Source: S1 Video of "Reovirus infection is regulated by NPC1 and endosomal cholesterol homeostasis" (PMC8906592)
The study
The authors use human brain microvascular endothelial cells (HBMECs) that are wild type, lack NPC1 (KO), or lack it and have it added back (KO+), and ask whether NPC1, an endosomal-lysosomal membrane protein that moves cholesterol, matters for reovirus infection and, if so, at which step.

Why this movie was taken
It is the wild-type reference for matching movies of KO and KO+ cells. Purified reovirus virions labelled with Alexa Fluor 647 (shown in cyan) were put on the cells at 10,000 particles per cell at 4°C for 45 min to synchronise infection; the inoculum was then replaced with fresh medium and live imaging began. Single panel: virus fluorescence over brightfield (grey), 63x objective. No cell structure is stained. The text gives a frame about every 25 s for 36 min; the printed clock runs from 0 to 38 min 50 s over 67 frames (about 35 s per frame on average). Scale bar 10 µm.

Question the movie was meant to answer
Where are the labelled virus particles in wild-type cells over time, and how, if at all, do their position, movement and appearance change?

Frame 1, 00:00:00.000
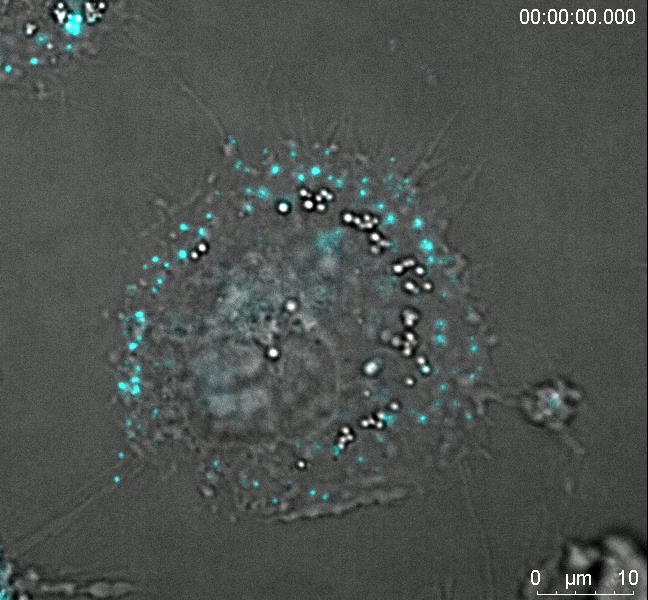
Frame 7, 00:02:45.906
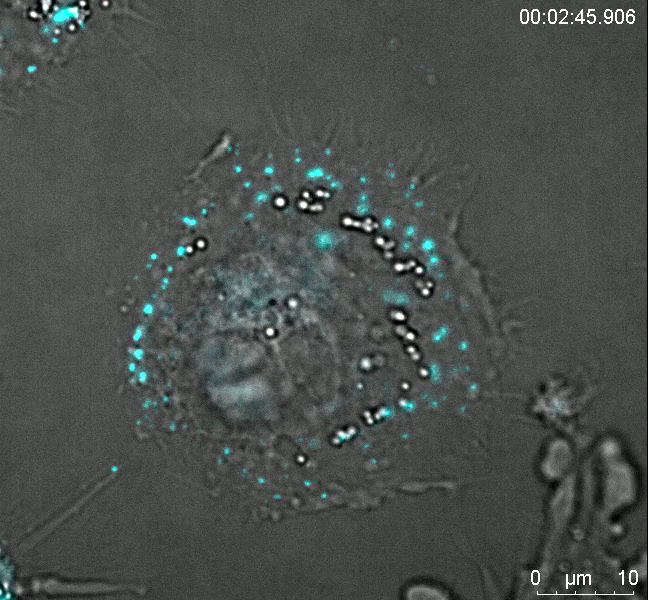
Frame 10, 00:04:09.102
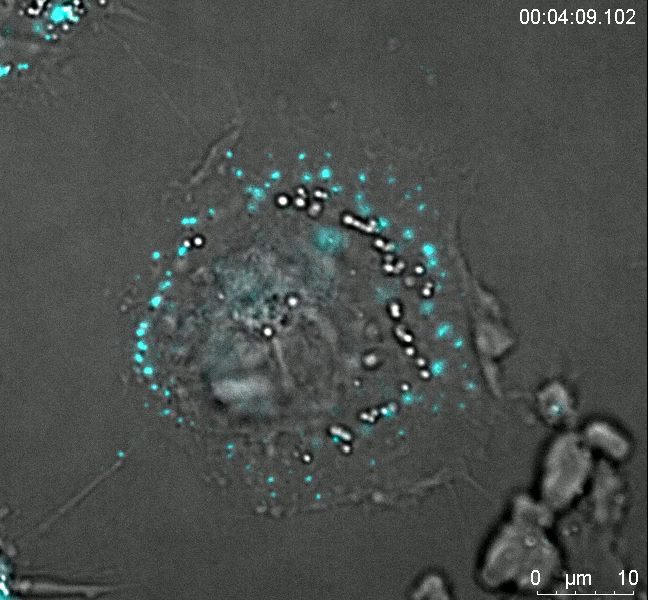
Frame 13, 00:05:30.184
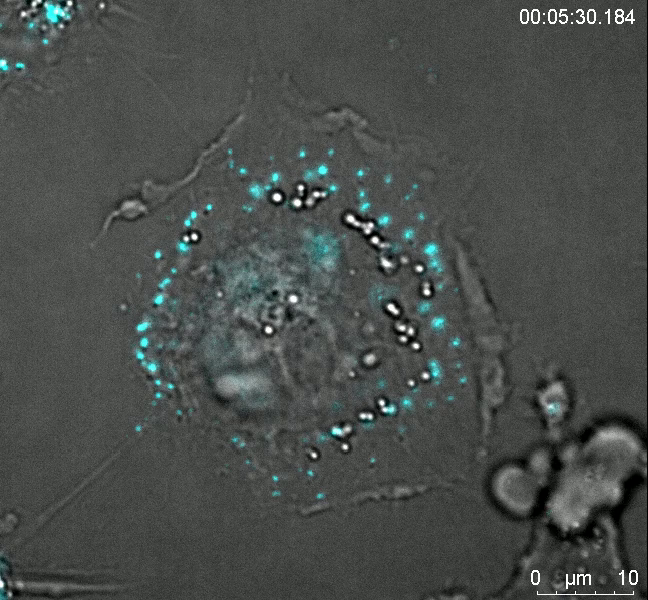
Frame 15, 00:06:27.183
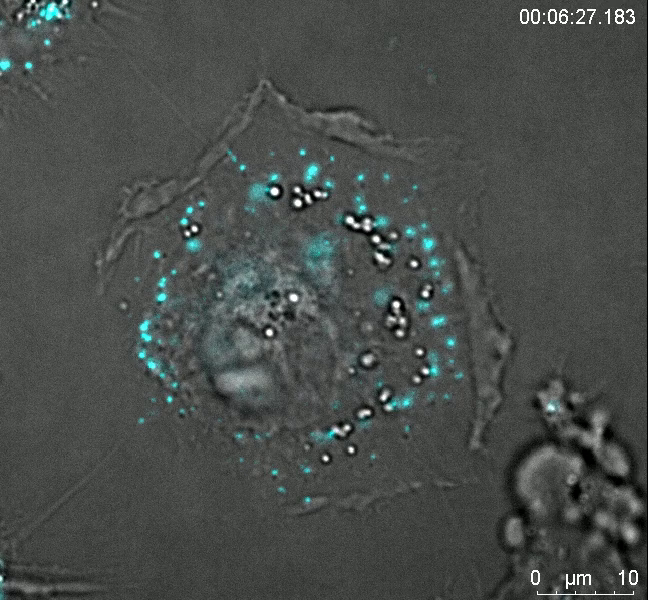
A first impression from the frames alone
A single virus spot travels several micrometres along an intercellular fibre to the cell. Seen: one spot on the fibre barely moves at first, then advances steadily toward the cell from about 2:45 and reaches the neighbourhood of its margin by 6–8 min. A faint line still lies behind it. Its mean pace during the run is roughly 2 µm/min, faster than most foci on the cell. Inference: rather than being pushed at a growing tip, as my notes favoured, it may surf along a retraction fibre or filopodium by retrograde actin flow. That would add cell-to-cell or fibre-to-cell delivery to direct binding.

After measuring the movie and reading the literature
Virus spot moves with a fibre's advancing tip
One virus spot between two cells moved about 8 micrometres toward the central cell, and for most of the run it stayed at the visible end of a thin fibre coming from the neighbouring cell and advanced with it, so this movie does not show the virus sliding along the fibre.

Three things this movie cannot settle come first: who owns the fibre, which cell supplies the force, and whether the virus enters. No membrane is labelled, no inhibitor was used, and the focus is lost at frame 20 after a pause and refocus.

What is seen is one event. A virus focus on a thin fibre between the lower-left neighbour and the central cell backs off by 1 µm, then moves 8.45 µm toward the cell between frames 4 and 19. Its straightest stretch runs at 1.65 µm/min, the fastest of 41 linked foci. Image shifts are far too small to explain it.

Surfing means sliding along a fibre that is already there. Here the visible fibre ends at the focus. A fit near the focus puts the end within 0.41 µm of it in 11 of 11 frames, 2-12; a fit that locates the fibre independently gives 11 of 11 or 10 of 11, depending on window length. Both advance about 5 µm. This is the first reader's own refuting condition, met for the main part of the run. Two cruder detectors were less steady.

I therefore favour carriage at the moving end of a neighbour-side protrusion (65%). I had expected the central cell to pull, since its flank foci retreat the same way. The test went against a simple pull: step speeds of the focus and three flank foci are not correlated (-0.47, -0.12, 0.16), and the focus closes on them. A faint line joins focus and cell in frames 10-13 but not reliably in 3-9. Push by the growing protrusion is at least as likely. From frame 13 the visible end falls 3 µm or more behind while the focus continues, but the whole fibre is fading, so a hand-over is not shown. Surfing on an unseen fibre keeps 20%; an optical end at a lamella edge, 12%.

The paper does not discuss it. Fig 3B shows the focus outside the drawn outline at 0 min. A circle in S4 lies within 0.6 µm of it in 15 of 19 frames, inside the cell contour. One focus will not affect their conclusion.

KO and KO+ movies show no matching event but have no comparable fibre; S5 and S6 show tracks only. A second focus in S1 could not be tracked.

The nearest paper opened is HPV-16 transport along filopodia and retraction fibres; HIV at filopodial tips and aquareovirus on protrusions are related. What remains new is a single sighting with a mammalian reovirus, of modest interest.

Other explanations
1. Surfing by retrograde flow along a fibre of the central cell (first reader), about 20%. For: 1.65 µm/min fits published transport (2.2±0.8); faint line ahead in frames 1-2 and 10-16. Against: no reliable line ahead in frames 3-9, and the fibre end moves with the spot. If the fibre is the neighbour's, retrograde flow would carry the spot the other way (established knowledge).
2. The visible fibre end is where the fibre leaves focus or meets the thin lamella edge, and the spot rides the lamella surface, about 12%. For: Fig 3B draws the spot outside the outline at 0 min and the 8-min outline seems to include its position (approximate mapping); lamella fibres appear after refocus. Against: a sharp end at the spot in 10-11 of 11 frames.
3. Drift or linking error, below 3%.

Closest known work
Nearest: PMC2518865 (opened). HPV-16 particles move along filopodia and retraction fibres of the receiving cell at 2.2±0.8 µm/min by actin retrograde flow. Same: incoming non-enveloped virus, protrusion, similar speed. Differs: there particles slide along stable labelled protrusions; here the spot stays at a moving fibre end. 
PMC3369929 (opened): budding HIV at filopodial tips reaches T cells. Same: virus at a tip, moved to another cell. Differs: newly made virus, about 1 µm/s.
PMC6256031 (opened): aquareovirus on actin-rich protrusions at 0 min. Differs: no tip-carried run between cells.
PMC4785137 (opened): review of surfing, retraction and filopodial bridges.
PMC7065821 (opened): reovirus transport inside axons, a different mechanism.
PMC13271742 (listing only): HPV recruited from matrix to cell surface.
Left as new: only that the spot is an incoming mammalian reovirus focus at a moving fibre end, seen once.

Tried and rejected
Half-maximum tip detector: gaps from -1.3 to 3.5 µm in frames 1-12, because contrast dips along the fibre. Fixed-line detector: good to frame 8-10, lost the fibre in frames 9-12 for some windows. Both replaced by step fits. Central-cell pull tested by step-speed correlation: not supported. Second focus as a repeat: track failed at once. Spot in frames 20-30: not recovered. KO search has only 59 track segments and is not fibre-specific.

